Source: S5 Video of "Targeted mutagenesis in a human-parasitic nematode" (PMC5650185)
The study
The authors inject CRISPR-Cas9 components against the muscle gene unc-22 (twitchin) into free-living adult females of the skin-penetrating parasitic nematode Strongyloides stercoralis, and examine movement and drug response in their offspring at the infective third-larval stage (iL3).

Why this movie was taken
It is the untargeted control for a nicotine assay. Nicotine is an acetylcholine receptor agonist. Larvae in water are placed on an agar chemotaxis plate, the drop is left to dry, 1% nicotine solution is pipetted onto them, and they are scored under a dissecting microscope after 8 min. This is one wild-type iL3 (UPD strain), labelled "wild-type iL3" at top left, filmed after 8 min in nicotine. Single panel, greyscale transmitted light, no fluorescent marker; the field is a bright disc with dark corners. A companion movie shows a larva from the unc-22-targeted group. Scale bar (bottom right) 100 µm. No clock is printed, and the frame interval and playback speed are not stated.

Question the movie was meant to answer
What posture and movement, if any, does a wild-type infective larva show after 8 min in 1% nicotine?

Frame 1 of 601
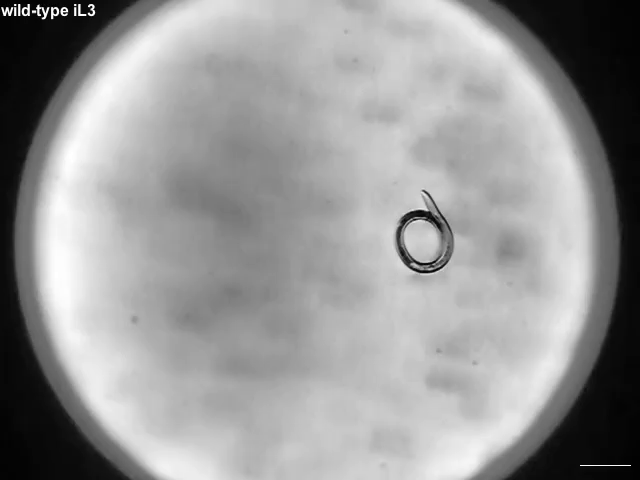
This infective larva moves with longitudinal body-wall muscles pulling on a pressurised body wrapped in cuticle. In nematodes generally, cholinergic motor neurons excite the muscle on one side while GABAergic neurons relax the other; alternating dorsal and ventral contraction sends bends along the body, which an infective larva uses to crawl and find a host. Nicotine bypasses that patterning by opening acetylcholine receptors directly, and sustained depolarisation can lock muscle in contraction. The drug probably has to cross the cuticle, since this stage does not feed. Twitchin, the giant sarcomere protein encoded by unc-22, normally regulates contraction and relaxation; in *C. elegans*, its loss makes muscle twitch in nicotine. This larva has intact twitchin, so it supplies the baseline.

After 8 min in the drug, the larva is tightly coiled: its body closes into a ring roughly 110 µm across, crossing itself, with one tapered end projecting. Muscle along the inner side must be shorter than along the outer side over most of the length, so bending is one-sided rather than an alternating crawling wave. That fits unequal, drug-driven contraction, but untreated larvae can also coil. One frame cannot distinguish rigid paralysis from a passing posture; whether the coil holds will decide.

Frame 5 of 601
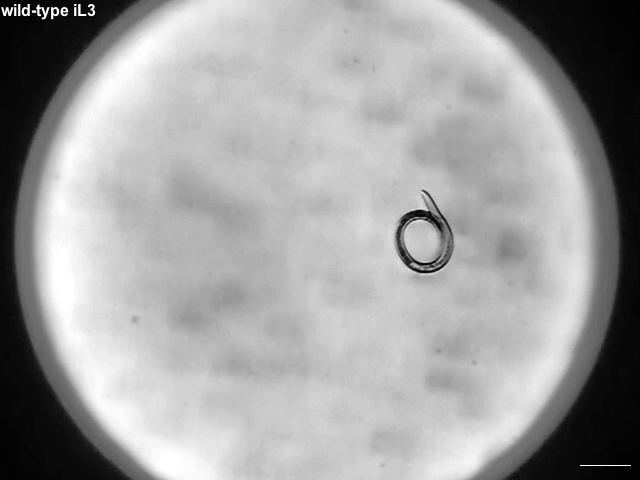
The larva holds exactly the same coil: the ring, the crossing point and the projecting tip all keep their places, and no bend travels along the body. The file shows each recorded image three times, so these two frames are neighbouring images. The shift in background brightness is a lighting change, not larval movement.

The muscle along the inner side is therefore not visibly relaxing or giving way to the opposite side from one image to the next, and no twitch shows at this resolution. That is what steady, drug-held contraction would look like, but one image step of unknown length is a very short test. A larva merely pausing in a coil would look the same, so rigid paralysis gains only slight support here.

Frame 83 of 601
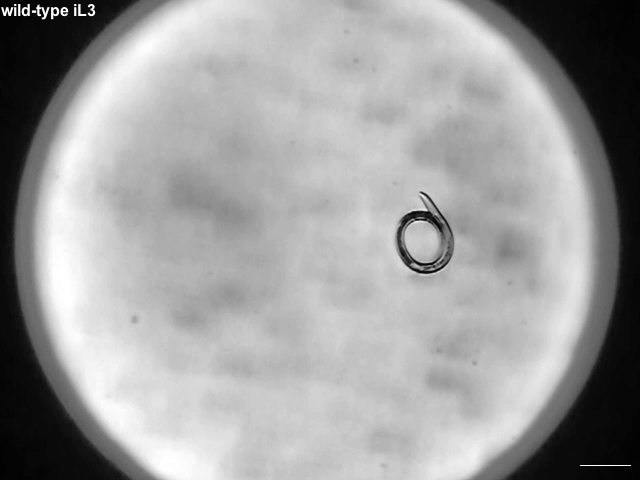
The larva keeps its body-wall muscle in the same one-sided contraction through this longer interval. The ring stays closed and crossed at the same place, with almost the same curvature, and no bend travels along the body. Normal crawling would need the inner-side muscle to relax while the opposite side shortened, and that alternation is not visible here.

The free tip is the small exception: it ends about 5 µm nearer the ring and slightly more hooked, while the upper part of the ring flattens a little. This could be weak residual contraction near that end, or passive settling of a stiff body, and it is too small to separate the two.

The longer hold favours nicotine-driven tonic contraction over a brief pause, and there is no obvious body-wide twitching. An inactive coiled larva remains possible, so rigid paralysis is better supported but not proven, and "complete immobility" would be too strong.

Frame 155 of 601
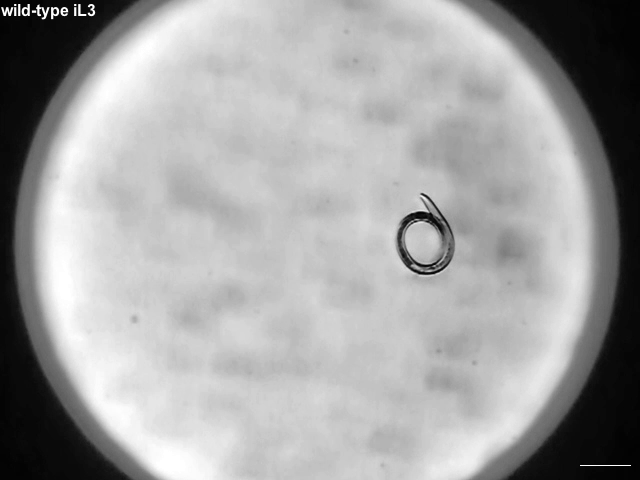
The larva's body-wall muscle still does not relax or alternate. Through another 72 frames the ring stays closed, crosses itself at the same place and keeps nearly the same curvature, with no bend starting at either end and no twitch visible. The projecting tip ends only about 3 µm closer to the ring, and much of that is shared by a slight shift of the whole coil. A stiff body settling on drying agar would explain this as well as weak residual contraction, so it is not evidence of active movement.

The longer hold adds modestly to the case for tonic contraction, with nicotine probably keeping acetylcholine receptors on the muscle, and perhaps on motor neurons, activated. Flaccid paralysis seems less likely because muscle losing tone would probably let the elastic cuticle straighten the coil, although friction or surface tension could hold it. Without an untreated larva or a touch test, quiescent coiling is still possible.

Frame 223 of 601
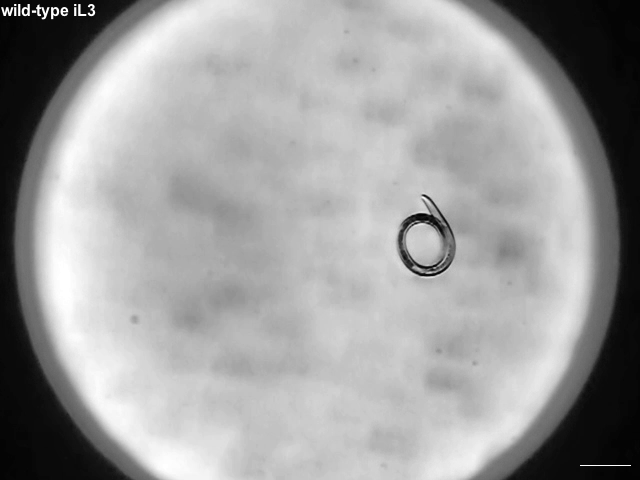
The larva's body-wall muscle keeps holding the same one-sided contraction, and no bend, twitch or relaxation appears over another 68 frames. The coil keeps its curvature and crossing point, but the ring shifts by about 3–4 µm, in the direction of the earlier drift, and the free tip largely shares the movement. A crawling larva would have to change shape to push itself along, so this animal is probably being carried passively as the agar or liquid film settles, or as the plate drifts.

That weakens the idea of residual contraction near the tip, because this time the tip barely moves relative to the ring. Tonic, nicotine-held contraction remains the best reading, and nothing here suggests that the muscle is recovering through receptor desensitisation, although the elapsed time is unknown. The still frames cannot exclude a quiescent coil or contractions too small to resolve.

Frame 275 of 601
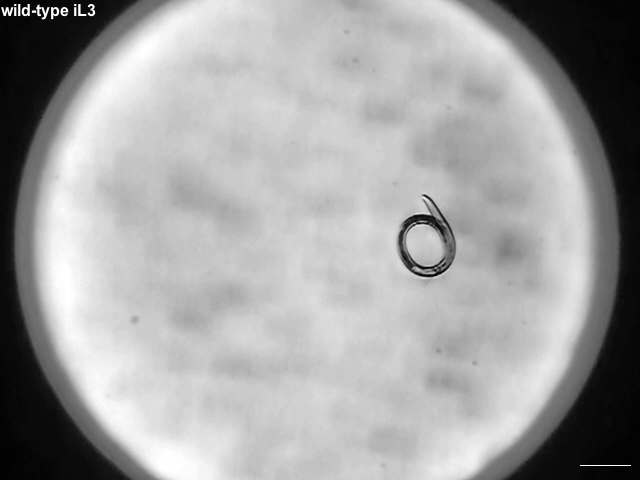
The larva's other end, tucked inside the ring where it runs alongside the free limb, shifts suddenly. For nearly all of these 52 frames this end, probably the tail, lies as a faint blurred band along the ring's inner edge. Within a single image step at the end of the interval it moves roughly 10 µm away from the ring's centre and lies over or under the neighbouring limb. The rest of the ring, the crossing point and the hooked free tip do not move with it, and the whole animal drifts by less than 2 µm.

A change this local and this fast is not drift. A brief contraction or relaxation of muscle near that end is possible, and so is a passive slip as one part of a stiff body slides past another or a liquid film lets go. The movie cannot separate these.

Most of the body-wall muscle is probably still held in tonic contraction by nicotine, since no bend travels along the body. One shift is not the repeated twitching that twitchin loss causes in *C. elegans*, but the larva is not perfectly still.

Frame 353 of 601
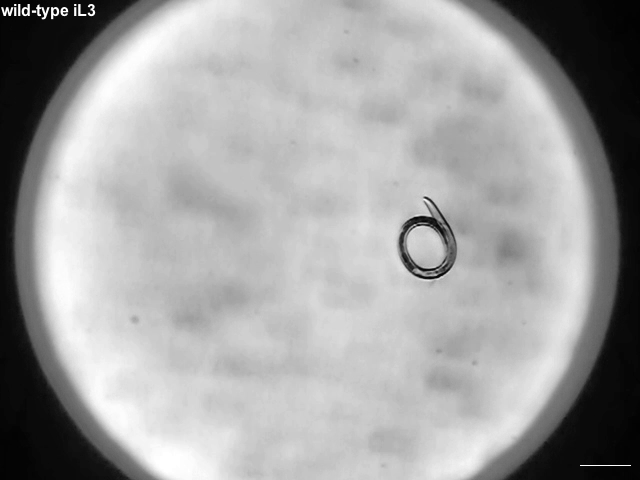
The larva's body-wall muscle still holds the coil without relaxing or alternating. The whole animal moves about 4 µm over these 78 frames, but the ring, crossing point and free tip move together by nearly the same amount. A larva pushing itself along would have to change the bend of its body, and this one visibly does not, so something outside its muscles is probably carrying it. The tucked end keeps the position it has just taken and makes no second jump.

The drift, slower over the previous stretch, is a little faster again. The specks in the background stay in place, but the same pattern lies in the same place in the companion nicotine movie of a different larva, so it belongs to the microscope rather than the agar. It therefore cannot show whether the larva slides over the agar, perhaps on a shrinking liquid film, or whether the whole plate drifts.

A body displaced with its shape intact is consistent with nicotine-held tonic contraction, but a quiescent coiled larva would ride along in the same way.

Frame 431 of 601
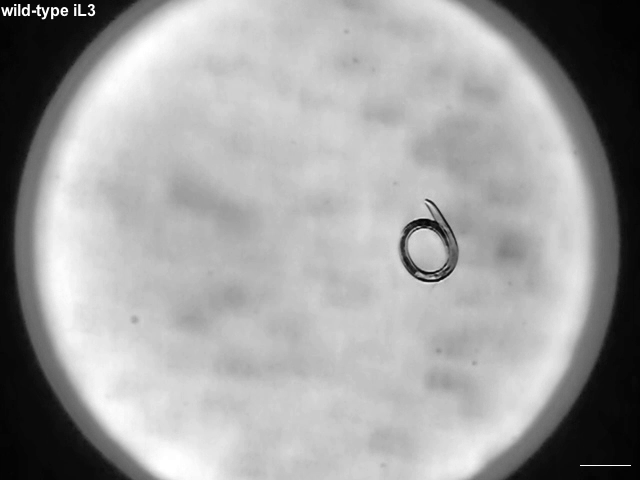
The larva's body-wall muscle still holds the same one-sided contraction, with no relaxation, travelling bend or twitch across these 78 frames. The whole animal moves another 6 µm or so in the same direction as before, gradually rather than in a jerk. The ring and free tip travel together, so curvature, crossing point and hooked end are all preserved.

Crawling or twitching would probably have altered the coil or moved it back and forth. A slow, one-way displacement of an unchanged shape instead suggests passive transport, by the drying liquid film or by drift of the plate. Because the background specks belong to the microscope, the movie has no mark in the agar that could tell these apart.

Nicotine-held tonic contraction therefore remains the best explanation, with no visible sign of recovery. The repeated drift adds evidence that the movement is passive, but does not tell rigid paralysis from quiescent coiling.

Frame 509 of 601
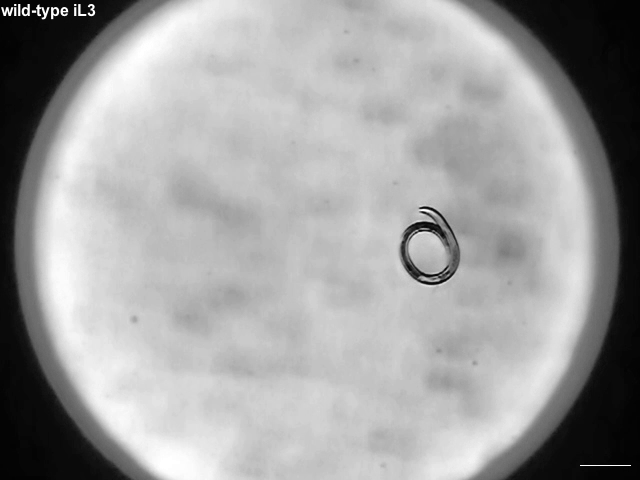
The larva bends its free end sharply inward, most likely because muscle there can still shorten further. Through most of the interval the coil only drifts slowly as before. Then, within the last dozen or so frames, the tip swings about 15 µm toward the ring in two quick jumps, the second about twice as large as the first, while the ring itself keeps its crossing point and nearly the same curvature. Passive drift does not readily explain such a local, abrupt change of shape, although a sudden pull from a liquid film cannot be excluded.

The bend deepens the existing curvature, so inner-side muscle probably contracts without the opposite side taking over. Nicotine may be driving it further, or motor neurons may retain some local control. The free end is pale, probably the pharyngeal (head) end, but its identity is uncertain.

This is a second local movement after the sudden shift of the tucked end, and clearer evidence that the larva is not fully paralysed, because here the body visibly changes its bend. Two inward jumps without a visible return are not the repeated twitching associated with twitchin loss.

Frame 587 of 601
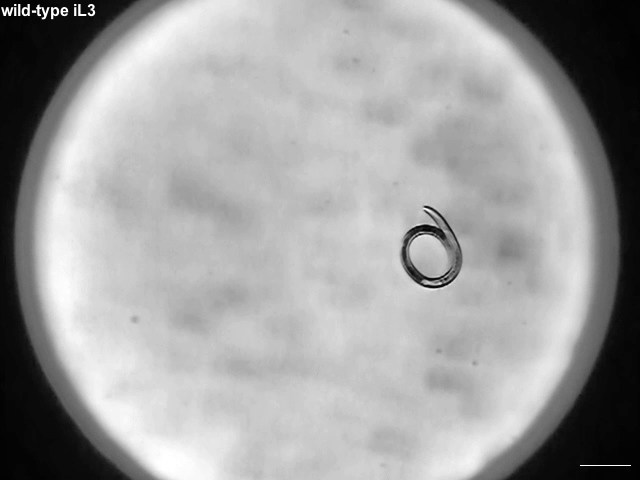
The larva slowly lets go of the sharp bend at its free end, so muscle there can probably still relax as well as shorten, while the rest of the body stays locked in the coil. The hook deepens by only another 2 µm or so, then starts to open within the first ten or so frames of the interval. It opens in small steps through most of the interval, leaving the tip about 10 µm farther out, still some 6–7 µm short of where it began. The ring keeps nearly the same curvature while drifting about 6 µm.

Bending took about a dozen frames and this release takes more than sixty, so the two are strongly unequal in speed. The tip probably opens because inner-side muscle loses tension and the elastic cuticle recoils, perhaps helped by contraction on the opposite side. A liquid film gradually releasing its pull could do the same, but a fast local bend followed by a return favours residual muscle activity. The last note's "without a visible return" therefore no longer holds.

One slow reversal is not repetitive twitching. Nicotine-held tonic contraction with weak movement at one end remains the best reading; quiescent coiling is still not excluded.

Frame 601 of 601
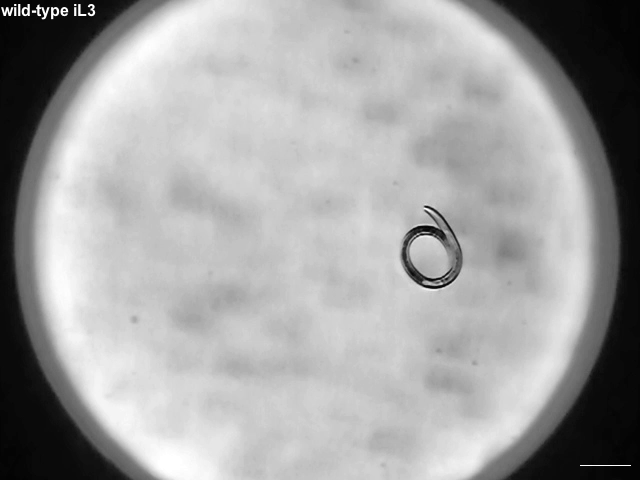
The larva's body-wall muscle stays almost as it was over these last 14 frames: the coil keeps its curvature, and no second bend or twitch follows. The free end opens by about 3 µm more, so the slow release is still going on, and any shift of the ring is about 1 µm, too small to count. The tip's bend and release was therefore not the start of a rhythm that continues here, although this stretch is too short to rule out another slow bend later.

Over the movie, this wild-type larva holds one tight coil after 8 min in nicotine, drifts with little change of shape, and makes two local movements: a sudden shift of the tucked end and, later, the bend and slow release of the free end. That is probably tonic contraction through acetylcholine receptors, with a little activity left near the ends. Muscle with intact twitchin shows no repetitive twitching here, which is the baseline for the unc-22-targeted larva. One animal without a touch test still cannot exclude quiescent coiling.

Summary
A nematode bends by alternating contraction of dorsal and ventral body-wall muscle against a pressurised, elastic cuticle. Cholinergic motor neurons excite the muscle and GABAergic neurons relax the opposite side. Nicotine opens acetylcholine receptors directly, so it can override this pattern and hold muscle contracted.

After 8 min in nicotine, this larva is already a closed, crossed ring about 110–120 µm across at frame 1. It stays coiled through frame 601, with no travelling bend. It moves about 30 µm, mostly after frame 275, probably by passive transport or plate drift. Two local movements interrupt the stillness. At frame 275 the end tucked inside the ring, probably the tail, shifts about 10 µm in one image step. Between frames 497 and 505 the free end bends inward by about 15 µm in two jumps, then opens slowly from about frame 520 and is still opening at the end. Elapsed times are unknown because the frame interval is not given.

Tonic contraction with residual activity near the ends is the best reading. Liquid-film forces, passive slipping or quiescent coiling remain possible.

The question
The movie answers the posture and movement question clearly for this one animal: a wild-type larva after 8 min in 1% nicotine is tightly coiled and nearly motionless. Frames 1, 155, 275, 509 and 601 all show the closed coil. The only abrupt changes are the shift of the tucked end at frame 275 and the bend of the free end near frame 500. No crawling or repetitive twitching is visible, although twitches that are tiny or fall between the recorded images would be missed. The contrast with the companion movies is strong: untreated wild-type larvae swim and crawl with alternating bends, and the unc-22-targeted larva in nicotine keeps changing posture throughout.

The cause is answered only partly. Later work uses nicotine to paralyse infective larvae for imaging (PMC11304987), so drug-induced paralysis is likely. But the same animal is not seen before the drug or touched during it, so the movie cannot prove that nicotine produced the coil or that the paralysis is rigid. A nicotine-paralysed wild-type adult in another companion movie is curved but not coiled, so a closed ring is not the only posture of paralysis.

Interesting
1. The free end bends within about a dozen frames and releases over eighty or more, while the ring stays closed. Muscle or motor neurons there may be less affected by nicotine, with contraction fast and elastic recoil slow. Confidence is moderate that this is muscular, low about the cause; a film could pull the tip. Film submerged larvae at higher magnification, identify the end, and compare calcium signals along the body.

2. The tucked end jumps about 10 µm in one image step and shows no return jump. It may be a brief muscle event, or stored tension slipping free where the body rubs against itself. Confidence that it happened is high, about its cause low. Record faster with sharp focus on both ends, and compare with heat-killed larvae placed in a coil.

3. The drift quickens: about 9 µm over frames 1–275, then about 22 µm by frame 601. The ring also becomes perhaps 8 µm wider, so small posture changes may have accumulated. Drying liquid is a possible mover, but the background specks belong to the microscope, so plate drift is equally possible. Track fixed marks in the agar and include heat-killed larvae.

4. The coil bends to one side throughout. Unequal dorsal and ventral drive could explain this, or nicotine may have fixed a bend already present. Confidence is low from one animal. Film many larvae from drug addition, score dorsal versus ventral coiling, include water controls, then wash out the drug.

